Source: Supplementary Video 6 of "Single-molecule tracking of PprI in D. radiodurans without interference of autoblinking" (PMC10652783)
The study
The authors image single molecules of PprI, a DNA repair and transcription regulator, in the radiation-resistant bacterium Deinococcus radiodurans. Unlabelled cells of this species also give spontaneous fluorescent spots ("autoblinking"). The authors compare these with tagged molecules in three imaging media: rich TGY, PBS and minimal medium (MM).

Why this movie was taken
It is the MM recording of the tagged strain, one of a set covering wild-type and tagged cells in each medium. PprI carries the photoconvertible protein mMaple3 at its C-terminus, at its own genomic locus. Cells were started in TGY, then grown and imaged live in MM on agarose pads. After pre-bleaching with strong 561 nm light, weak 405 nm light activates a few molecules at a time and weaker 561 nm light excites them (near-TIRF/HILO illumination). Single greyscale panel; bright spots may be mMaple3 or autoblinking, and cell outlines are not marked. 300 frames, 0.01746 s each (about 5.2 s). Scale bar 5 µm.

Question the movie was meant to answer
How do fluorescent spots in the tagged cells look in this medium, in brightness against background, in duration and in movement?

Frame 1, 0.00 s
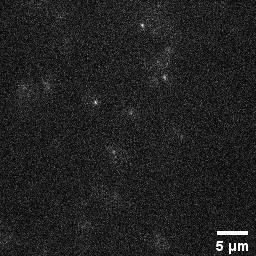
Each *Deinococcus radiodurans* cell, a coccus about 2 µm across that often stays joined in pairs or tetrads, holds a compact nucleoid surrounded by cytoplasm in which PprI works. In other work, PprI acts as a metalloprotease that cleaves the repressor DdrO after DNA damage, releasing repair genes. No damage is described here, so these cells should show PprI in its resting state. A freely diffusing molecule should cross a good part of the cell within a few frames, while one held on DNA or a large complex should stay put. The complication is autoblinking: the cells' own emitters can also flash, and MM may alter how many do so or the background they sit on.

At this moment only a few molecules are emitting, as expected from sparse photoconversion. Three compact spots stand out, with a few weaker ones, while many dim patches of roughly cell or cell-cluster size, probably residual cellular fluorescence, contain no clear spot. The sharpest emitters moved little during this exposure, since a fast cytosolic protein would smear over roughly half a micrometre in 17 ms. They could be slow or bound PprI-mMaple3, or stationary autoblinkers; one frame cannot separate these or give durations.

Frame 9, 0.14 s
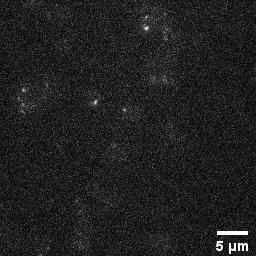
Two kinds of emitter behaviour now separate. In a cell near the middle of the field, one emitter stays lit throughout the 0.14 s and shifts by only about 0.1–0.2 µm, close to localisation error. A freely diffusing protein would have explored much of its cell by now, so this emitter is held in place: PprI-mMaple3 on DNA or in a large complex, or a fixed autoblinker. A weaker spot in the cluster to its left also holds position over several exposures.

Most other spots are brief. The spot in the cells above and to the right fades within about one exposure, and others flash in single exposures. Near the upper cluster, the first spot vanishes and a bright one appears roughly 0.8 µm away about 0.1 s later, so it may be a new emitter or the same one returning. Bleaching, dark states or fast motion could end these flashes. The dim patches also fluctuate, so fast, blurred PprI may contribute to them, beyond residual cellular fluorescence.

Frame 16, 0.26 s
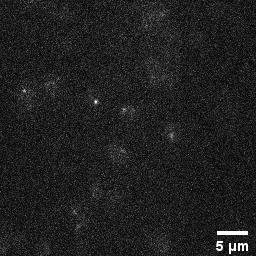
The held emitter in the middle cell stays bound or fixed: it has now been lit in every exposure for about 0.26 s without leaving its site. The weaker spot in the left cluster also keeps its position while fluctuating in brightness, and a third, in the cell near the field centre, keeps recurring at one site from 0.14 to 0.26 s. Such persistence fits PprI-mMaple3 on DNA or in a large complex, but duration alone cannot exclude fixed autoblinkers.

The upper cluster's changing spots are separate emitters rather than one moving molecule. Its bright site fades by 0.16 s, then two spots light side by side at 0.17 s; one lasts a single exposure, while the other stays within about 0.5 µm until 0.23 s and goes dark.

In the cells just below, a compact patch at 0.21 s spreads over about a cell's width one exposure later and then fades, as a diffusing cytosolic molecule would. The cell to the right of centre flashes sharply at 0.17 s, weakens at once, then shows a blurrier glow about 1.3 µm away at 0.26 s. Gaps between these flashes mean successive emitters could mimic movement. The spread patch gives only weak support to fast PprI adding to the dim cell glow.

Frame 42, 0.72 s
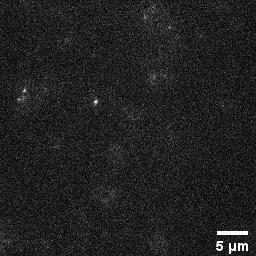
The emitter in the middle cell is still confined after about 0.72 s, roughly 41 exposures. It dims near 0.33 and 0.49 s but is never fully dark and brightens again at the same site, so it seems to blink within exposures or shift slightly in depth rather than come free. Its duration does not identify it: in other work most autoblinkers leave within tens of milliseconds but a few immobile ones last over 1 s (PMC6145920), and a bound, slowly bleaching PprI-mMaple3 fits as well.

The left cluster also keeps its fixed emitter. A second spot appears about 2 µm away at 0.49 s, is not distinct at 0.56 or 0.65 s, and another lies about 1 µm from that site at 0.72 s: either one mobile molecule or two separate activations.

In the cell right of centre, a spot at 0.33 s and another at 0.65 s fall within about 0.3 µm of the 0.26 s glow. This weakens my earlier reading of mobility there and favours a blinking fixed emitter or repeated binding at one site. The upper cluster's bright flash at 0.49 s lasts one exposure and relights the site used at 0.12–0.14 s, another sign of a reused site, while diffuse cell glow continues to fluctuate.

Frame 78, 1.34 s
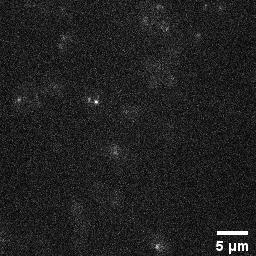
Held emitters now turn up at several sites, while the rest of the cell glow stays diffuse and changeable. Beside the long-lived emitter in the middle cell, a weaker one lights at 0.86 s about 1.1 µm away and is still seen at 1.34 s. The original stays lit alongside it, so this is a separate emitter rather than the first moving. The companion's position shifts by about 0.45 µm between roughly 1.1 and 1.25 s, so it creeps slowly or gives way to a close neighbour; in other work about half of autoblinkers creep along the cell wall (PMC6145920), but a loosely tethered PprI-mMaple3 could too. The original has now lasted about 1.3 s at one site.

In the left cluster, the first emitter holds its site until about 1.27 s and then goes dark. The spot seen at 0.72 s keeps its own site beside it and is still lit at 1.34 s. The two overlapped for over 0.5 s, so the second is a fixed, flickering emitter rather than the mobile molecule I considered.

The cell below the middle keeps a broad, fluctuating glow without a stable focus, consistent with fast cytosolic PprI blurred over exposures or with residual cellular fluorescence. A lower cell brightens into a compact spot at 1.34 s, too late to judge its motion.

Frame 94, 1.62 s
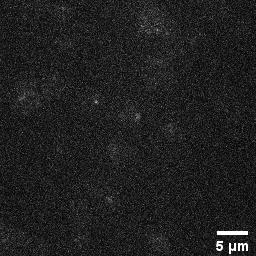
The long-lived emitter in the middle cell stays anchored, now at about 1.6 s. It dims at 1.40 s, recovers at the same site and is weak again at 1.62 s. Its companion briefly outshines it at 1.40 s, then weakens and is no longer distinct by 1.62 s. Unequal fluctuations support two independent emitters. In the left cluster the first emitter's site stays dark, while the second holds within about 0.3 µm through the interval, only faint at 1.62 s; a dark state or blinking within exposures could explain the dip.

The upper cluster lights several spots in one exposure at 1.48 s. One keeps a site lit in most exposures from 1.36 to 1.52 s, and another, about 1.5 µm away, has a faint counterpart near 1.62 s. Several fixed emitters are therefore active there together.

The lower cell's compact spot is already gone by 1.40 s, so it was brief. In the cell near the field centre, faint foci at 1.54 and 1.62 s lie about 0.5 µm apart, with another nearly 1 µm from both at 1.61 s: a mobile PprI molecule slowing briefly, or separate activations.

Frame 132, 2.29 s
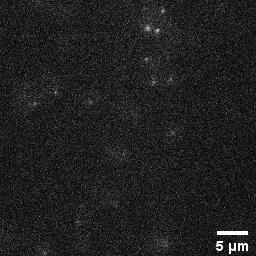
The long-lived middle-cell emitter goes dark in one step. It is lit in every exposure at the same site until 2.03 s, at roughly constant brightness, and is gone one exposure later. An abrupt loss without earlier decline is what one fluorophore bleaching or entering a dark state would give, though an endogenous fluorophore leaving its site would look the same. The weak, blurred focus at 2.29 s lies about 0.8 µm away, close enough to be its companion relighting, so it is not good evidence of release.

The left cluster's second emitter ends similarly at 1.82 s, after about 1.1 s at one site, and a new one holds from about 2.1 s. Just below the upper cluster, an emitter lights at 2.08 s and keeps its site through 2.29 s, dimming after the first few exposures.

The upper cluster lights two sharp spots about 1.6 µm apart in the same exposure. Both fall near sites lit at 1.62 and 1.73 s, so at least two emitters are present, which supports recurring fixed emitters over one hopping molecule.

In a cell right of centre, a spot appears at 2.06 s and brightens in place at 2.18 s; at 2.29 s only a weaker spot remains, about 1.2 µm away. Bound PprI-mMaple3 could have let go, but bleaching and a second activation fit equally.

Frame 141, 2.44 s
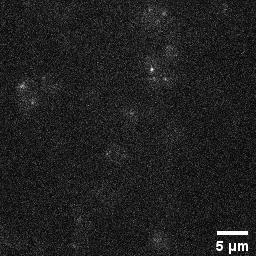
The clearest candidate so far for PprI-mMaple3 leaving a held site appears in the cells just below the upper cluster. The emitter lit since 2.08 s is still at its site at 2.34 s; over the next two exposures its signal smears along about a cell's width while that cell's total light stays up, then both fall away by 2.39 s. Release, fast diffusion and bleaching would do this, though another diffusing molecule could coincide with loss of the first.

The sharp focus that lights at 2.39 s and stays through 2.44 s is probably not the same molecule recaptured. It sits about 2.2 µm away in the neighbouring cell, across a dip in glow that marks the boundary, so a cytosolic molecule should not reach it. A separate emitter is much simpler.

A cell near the field centre changes from a compact focus at 2.34 s to cell-wide glow at 2.41 s, as fast cytosolic PprI could produce.

In the upper cluster, both sites of the 2.29 s pair go dark by the next exposure and relight separately, near 2.37 and 2.41 s, strengthening the case for fixed, blinking emitters. Right of centre, one focus recurs within about 0.3 µm from 2.34 to 2.41 s, then disappears; a second spot's position varies around it.

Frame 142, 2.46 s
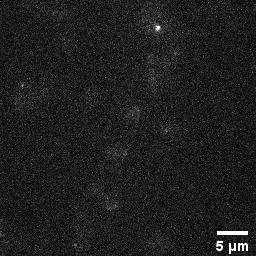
The held focus in the cells just below the upper cluster lets go or goes dark within one exposure (17 ms), as do the two weaker spots beside it. Its stay at that site therefore lasted only about 0.05–0.07 s. Such an abrupt end fits bleaching or a dark state of one molecule. Unbinding is also possible, because a freed PprI-mMaple3 would spread the same photons across the cell, and only faint diffuse glow remains there.

In the upper cluster, both earlier spots go dark while a much brighter, compact emitter lights about 2.5–3 µm away. Covering that distance in one exposure would need diffusion near 100 µm²/s, several times faster than typical for bacterial cytosolic proteins, so this is almost certainly a separate emitter, mMaple3 or autoblinker. It lies within about 0.4 µm of the flash seen there at 2.41 s, so it probably belongs to the same recurring site. Its sharpness shows little motion during the exposure.

One left-cluster emitter weakly keeps its site, while the cell near the field centre shows mostly diffuse glow.

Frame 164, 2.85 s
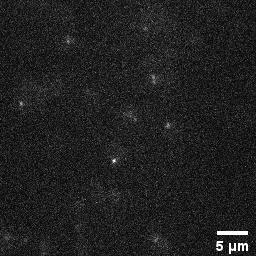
The middle cell briefly relights its long-held site. From 2.51 to 2.55 s a focus shines within about 0.1 µm of the emitter lost at 2.04 s, then is gone again. The earlier loss may therefore have been a dark state of about 0.5 s, or a second molecule has used the same spot.

The cell just below the field centre, until now mostly diffuse glow, gains a held emitter. A compact focus is distinct from about 2.67 s and stays within about 0.3 µm through 2.85 s, where it is brightest. It lies at one end of the boundary between the doublet's two cells. PprI-mMaple3 caught on DNA or a large complex would look like this, as would an envelope-bound autoblinker; about 0.18 s is too short to choose.

In the upper cluster, the very bright 2.46 s emitter is gone by the next exposure. A dimmer focus about 1.3 µm away recurs within roughly 0.5 µm, with variable brightness. The cell right of centre likewise holds a focus within about 0.5 µm from 2.65 s, suggesting confinement or blinking at neighbouring sites.

Just below the upper cluster, a patch about 1 µm wide at 2.78 s becomes tighter at 2.85 s. A slowing PprI molecule could do this, but overlapping emitters fit equally. The left cluster's earlier site is dark, and its new spot, 3 µm away, is probably a separate emitter.

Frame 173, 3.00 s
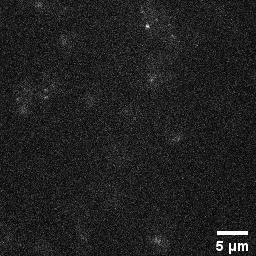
The cell just below the field centre shows what looks like a held emitter turning mobile. Its focus keeps the same site at 2.86 s but is weaker, and by 2.90 s that spot has given way to a glow 1–2 µm wide, centred nearly 1 µm away. The cell's total light stays raised through 2.95 s, then drops sharply by 2.97 s. A PprI-mMaple3 molecule that let go after about 0.2 s, diffused and then bleached would do this. A bleached fixed emitter plus another diffusing molecule would too.

The left cluster's new emitter follows a similar course: it holds its site from 2.85 to 2.95 s, then only diffuse glow remains there. Just below the upper cluster, signal stays within about 0.5 µm but becomes two-lobed from 2.93 s, favouring two close emitters over my slowing-molecule reading; it is diffuse by 3.00 s.

The upper cluster's sharp flash at 3.00 s reuses the 2.86 s site, again fitting a fixed blinker. The spot right of centre now lies 2.5 µm from its earlier focus, probably a separate emitter.

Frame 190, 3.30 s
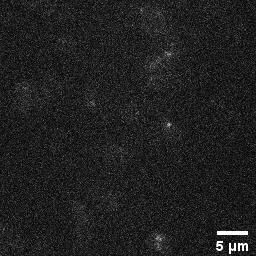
The lowest cell now holds the steadiest emitter. Its glow tightens to a focus by 3.06 s that stays within about 0.2 µm through 3.25 s, then broadens with a second lobe about 1 µm away at 3.30 s. PprI-mMaple3 bound to DNA or a large complex would do this, the late spread reflecting release or a second emitter; a fixed autoblinker also fits.

Just below the upper cluster, two foci about 1.2 µm apart light at 3.14 s, one near a 3.06 s site and the other relit at 3.30 s, again favouring fixed blinkers. The band extending from it could be fast PprI or overlapping emitters. The cell right of centre likewise reuses its 3.06 s site at 3.30 s, within about 0.4 µm.

The cell just below the field centre glows broadly again at 3.06–3.11 s, so its fading at 3.00 s need not have been bleaching. It briefly tightens at 3.14 s, then spreads, consistent with mobile PprI or new activations.

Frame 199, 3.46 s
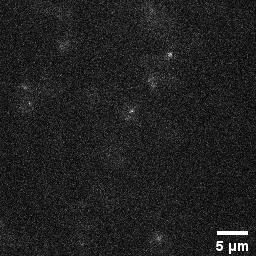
The lowest cell keeps its emitter held. The focus stays within about 0.2 µm of its site from 3.30 to 3.46 s and is sharpest at 3.39 s, when the second lobe is no longer distinct. The broadening at 3.30 s was therefore probably another emitter rather than release. Including the earlier stretch, the hold lasts about 0.4 s, which suits stably bound PprI-mMaple3 or a fixed autoblinker. The site lies on the boundary between the doublet's two cells, where the envelope is doubled.

Just below the upper cluster, the emitter sharpens at 3.32 s, is dark at 3.35–3.40 s, then relights within about 0.3 µm at 3.42 s and persists at 3.46 s. Returning after a gap of up to 0.1 s favours blinking at one site. The upper cluster's flash at 3.35 s is brief, absent at 3.32 and 3.39 s.

The cell near the field centre glows diffusely from 3.32 to 3.42 s, then gains a compact focus at 3.44–3.46 s. The cell's total light rises by more than half as the focus appears, so a newly activated emitter is more likely than capture of a mobile PprI already glowing there. Two exposures are too few to show binding.

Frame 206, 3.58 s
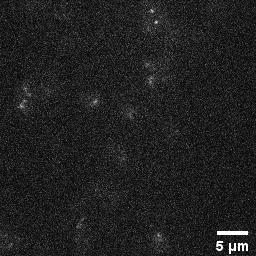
The cells show both behaviours at once: held emitters at the top of the field and looser signal near the centre. In the upper cluster, an emitter lights by 3.47 s and keeps its site through 3.58 s, and a second, about 1.9 µm away, is sharp at 3.56 and 3.58 s. Bound PprI-mMaple3 or fixed autoblinkers would both do this.

Just below, the relit emitter stays put until 3.54 s, then goes dark by 3.56 s, ending a hold of about 0.14 s. Its close companions at 3.47 and 3.53 s are brief, so they are probably separate emitters. In the left cluster, weak emission returns from 3.47 s close to the first emitter's old site.

The focus in the cell near the field centre blurs by 3.47 s and becomes cell-wide glow by 3.49 s, so nothing there was stably captured. In its neighbour toward the left cluster, the middle cell, glow tightens at 3.56 s into a focus that lies about 0.7 µm away at 3.58 s. This second position falls within about 0.1 µm of the cell's long-held site, so that site relighting, or a new molecule caught there, is simpler than PprI slowing at random.

The lowest cell's emitter stays near its site, but looks broader after 3.53 s.

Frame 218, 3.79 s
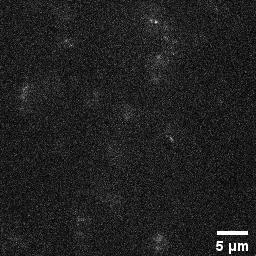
Several cells keep anchored emitters lit side by side. In the upper cluster, the lower of the 3.58 s pair holds its site through 3.79 s, about 0.3 s since it lit, despite dimming at 3.68 and 3.75 s; its partner fades by 3.65 s. A spot about 2 µm away at 3.68–3.72 s and another less than 1 µm away at 3.79 s are probably separate emitters. Bound PprI-mMaple3 or fixed autoblinkers would both do this.

The lowest cell's signal is weaker and broader but still peaks at the same place on the boundary between its two cells, so the emitter there dims rather than clearly comes free. In the left cluster, weak emission stays near the first emitter's old site through 3.79 s, blurring into an elongated glow at times, while a second focus about 2.5 µm away fades soon after 3.60 s.

The cell left of centre loses its focus within one exposure and becomes faint, so that relighting was brief. Just below the upper cluster, two patches about 3 µm apart recur near the same places at 3.65 and 3.75 s, probably in neighbouring cells.

Right of centre, a 1 µm streak at 3.79 s could be PprI moving during one exposure, or two close emitters.

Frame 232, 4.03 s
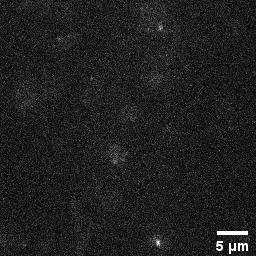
Three anchored emitters end close together. In the upper cluster, one holds its site from 3.47 s through 3.98 s, about 0.5 s in all, and is gone by 4.00 s, when a brighter emitter lights about 1.9 µm away. By the next exposures that one is dark and another has lit about 2 µm from it, at a site already used there. Bleaching or blinking of separate fixed emitters explains this more simply than one hopping molecule.

The left cluster brightens to a focus at 3.82–3.91 s within about 0.3 µm of its first emitter's site, where weaker emission has run since 3.47 s, then falls to broad glow by 4.00 s. The same place has thus held emitters twice.

The lowest cell's boundary site tightens to a focus at 3.95 s, then dims at 3.96 s after about 0.9 s of nearly continuous emission. Signal there then flickers, and its sharpest spot lights about 0.6 µm away along the boundary at 4.03 s, probably a new activation. Just below the field centre, glow brightens across the cell without settling, as fast PprI could produce.

Right of centre, foci recur about 0.7 µm from the streak, so two nearby emitters now seem more likely than motion.

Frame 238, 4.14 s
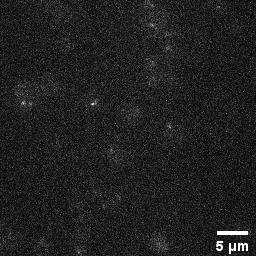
The cells just below the upper cluster give a compact example of a brief hold. Their diffuse glow gains a bright focus at 4.09 s that stays within about 0.3 µm through 4.12 s, then is replaced by two faint patches at 4.14 s. PprI-mMaple3 caught for about 0.05 s and then released would do this, but so would a short-lived emitter over existing glow.

In the upper cluster, an emitter holds one site at 4.05 and 4.07 s, then goes dark. Right of centre, a weak focus keeps one site from 4.09 to 4.14 s, close to faint signal seen there at 4.03 s, again favouring a fixed emitter.

The cell left of centre alternates between weak foci and glow before a sharp spot lights at 4.14 s, about 0.7 µm from the previous one: restless PprI or several emitters. Left-cluster foci shift by 1–3 µm between exposures, probably separate emitters.

The lowest cell's bright spot weakens by 4.05 s, leaving cell-wide glow, so no stable hold followed.

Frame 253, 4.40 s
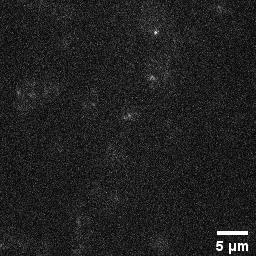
The cell left of centre turns out to hold an anchored emitter. The sharp spot seen at 4.14 s keeps its site through 4.40 s, about 0.26 s, so "restless PprI" no longer describes its behaviour there. It sits about 0.6 µm from the cell's earlier long-held site, so it is a different one. It dims progressively, unlike that emitter's single-step end; blinking within exposures, a drift in depth or two overlapping molecules may contribute. Bound PprI-mMaple3 and an autoblinker, which in other work is also a single molecule (PMC6145920), remain possible.

The upper cluster gains a similar emitter, bright by 4.26 s, brightest at 4.36 s and still at its site at 4.40 s. Just below, one emitter holds from 4.19 to 4.31 s, broadens at 4.36 s and is gone by 4.40 s. Another, about 3 µm away, is lit alongside it at 4.31 s, so they are separate rather than one molecule hopping.

The cell near the field centre shows looser behaviour: its diffuse glow gains a blurred focus at 4.36 s, then one about 1 µm away at 4.40 s. A mobile PprI molecule slowing within the cell could do this, as could two activations.

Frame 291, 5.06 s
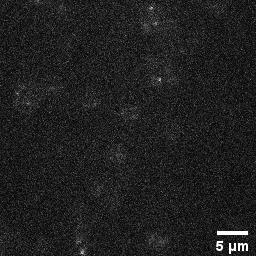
The cells now show mostly anchored emitters, several active side by side. The upper cluster's emitter lasts from 4.24 to 4.87 s, about 0.6 s, and is dark by 4.96 s. It is not perfectly still: its centre lies about 0.4 µm off its first site at 4.49–4.57 s, then returns close to it, so a loosely held molecule or a brief neighbour at a recurring site is involved. Two others there recur at their own sites through 5.06 s. Just below, an emitter lit by 4.73 s keeps within about 0.2 µm through 5.06 s. Left-cluster cells repeatedly light two sites about 2.3 µm apart from 4.63 s, so their earlier position changes are better read as separate fixed emitters. At the lower edge, two emitters 2 µm apart coexist at 4.96 s.

Left of centre, the dimming emitter blurs into glow by 4.63 s. The emission that recurs there from 4.75 s is centred about 0.3 µm away, more than localisation error, so it is a close neighbour or a shifted molecule rather than simple relighting. The cell near the centre gains a brief focus at 4.73 s but otherwise glows diffusely, as fast PprI could produce.

Bound PprI-mMaple3 and autoblinkers could both give these repeated sites; these cells alone cannot identify which.

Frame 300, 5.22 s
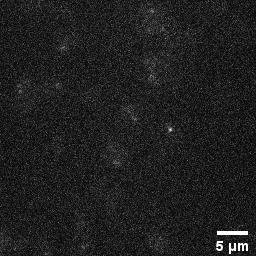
The cells end the recording as they began, with sparse emitters lighting at fixed sites over diffuse glow. In the upper cluster, one site lit at 5.06 s is not distinct at 5.10–5.12 s, then flashes brightly at 5.13 s and is still lit at 5.17 s, so it blinks. Left of centre, a focus at 5.10–5.12 s matches the faint 5.06 s site, then disappears.

Just below the upper cluster, the held emitter gives way at 5.10 s to a two-lobed patch, one lobe at the old site and the other about 1.4 µm away, and only glow remains at 5.12 s. PprI-mMaple3 release could contribute, but a second emitter is simpler. Right of centre, the sharp spot at 5.20–5.22 s lies about 1.4 µm from the 5.12 s spot, with a dim focus between them at 5.17 s: a molecule moving then caught, or separate activations.

Overall, brief flashes and anchored, blinking emitters are clearer here than any continuous track of mobile PprI. Separating PprI from autoblinking needs the untagged cells in MM.

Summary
In other work, PprI cleaves the repressor DdrO after DNA damage and so releases repair genes (PMC10904395). No damage is described here, so these *D. radiodurans* cells should show PprI at rest, moving through the cytoplasm or held on DNA or a large complex. Throughout 0–5.22 s, the cells lit sparse emitters over faint, fluctuating glow. One middle-cell emitter was lit at one site in every exposure from 0.00 to 2.03 s, went dark in a single step, and the site relit briefly at 2.51–2.55 and 3.58 s. Others held for about 0.5–1.3 s (left cluster, 0.07–1.27 and 0.70–1.82 s; lowest cell, 3.04–3.95 s; upper cluster, 3.47–3.98 and 4.24–4.87 s). Many flashes lasted only one or a few exposures. Several cells relit the same sites after dark gaps, so many apparent hops are better read as fixed emitters. The best candidates for held molecules coming free, at 2.34–2.37 s and 2.86–2.95 s, showed spread glow while the cell's total light stayed up; neither gave an unbroken track.

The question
In MM, the brightest emitters stand out clearly from weak cell glow and darker surroundings (0.00, 3.00, 5.22 s), though many others barely exceed the glow. Durations range from single exposures to 2.03 s. Movement is least clear: anchored spots stay within about 0.2–0.5 µm, whereas the streak at 3.79 s and spread patches at 2.37 and 2.90 s are only candidates for mobile PprI. Untagged cells in MM (Supplementary Video 3) show the same kind of faint glow but very few spots: about 0.25 per µm² of cell per recording against about 6 here, at one threshold relative to noise, none lasting beyond seven exposures. Most spots here are therefore probably PprI-mMaple3, though this is one field each and display scaling differs. Single spots still cannot be assigned: untagged cells in TGY hold some emitters for up to about 0.8 s. Tagged cells give roughly 0.6 spots per µm² in TGY and 2.6 in PBS by the same measure, so contrast is best in MM. Other work also finds low autoblinking in MM (PMC6145920).

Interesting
First, one emitter stayed at one site for 2.03 s at steady brightness and ended within one exposure. A single bound PprI-mMaple3 fits; so would a rare long-lived autoblinker, of which a few last over 1 s in other work (PMC6145920). My confidence is high in the persistence, low in the cause. Fixed tagged cells and more untagged MM fields would test it.

Second, cells reused particular sites, some at the boundary inside doublets (lowest cell, 3.04–3.95 s). Averaged over time, the glow outlines the envelope and septa, in untagged cells too. Autoblinkers are known to concentrate there, so envelope sites need caution; PprI kept out of the condensed nucleoid could also favour the edge. I am confident of reuse, not of the reason. Co-imaging nucleoid and membrane, with a DNA-binding-deficient PprI, would test binding.

Third, even spot-poor cells flickered in total light 1.4–1.9 times more than pixel noise predicts, whereas untagged MM cells did not exceed noise. Fast or out-of-focus PprI-mMaple3 probably adds to the glow, on top of cellular fluorescence. My confidence is moderate. Shorter, stroboscopic exposures would show whether these molecules diffuse.

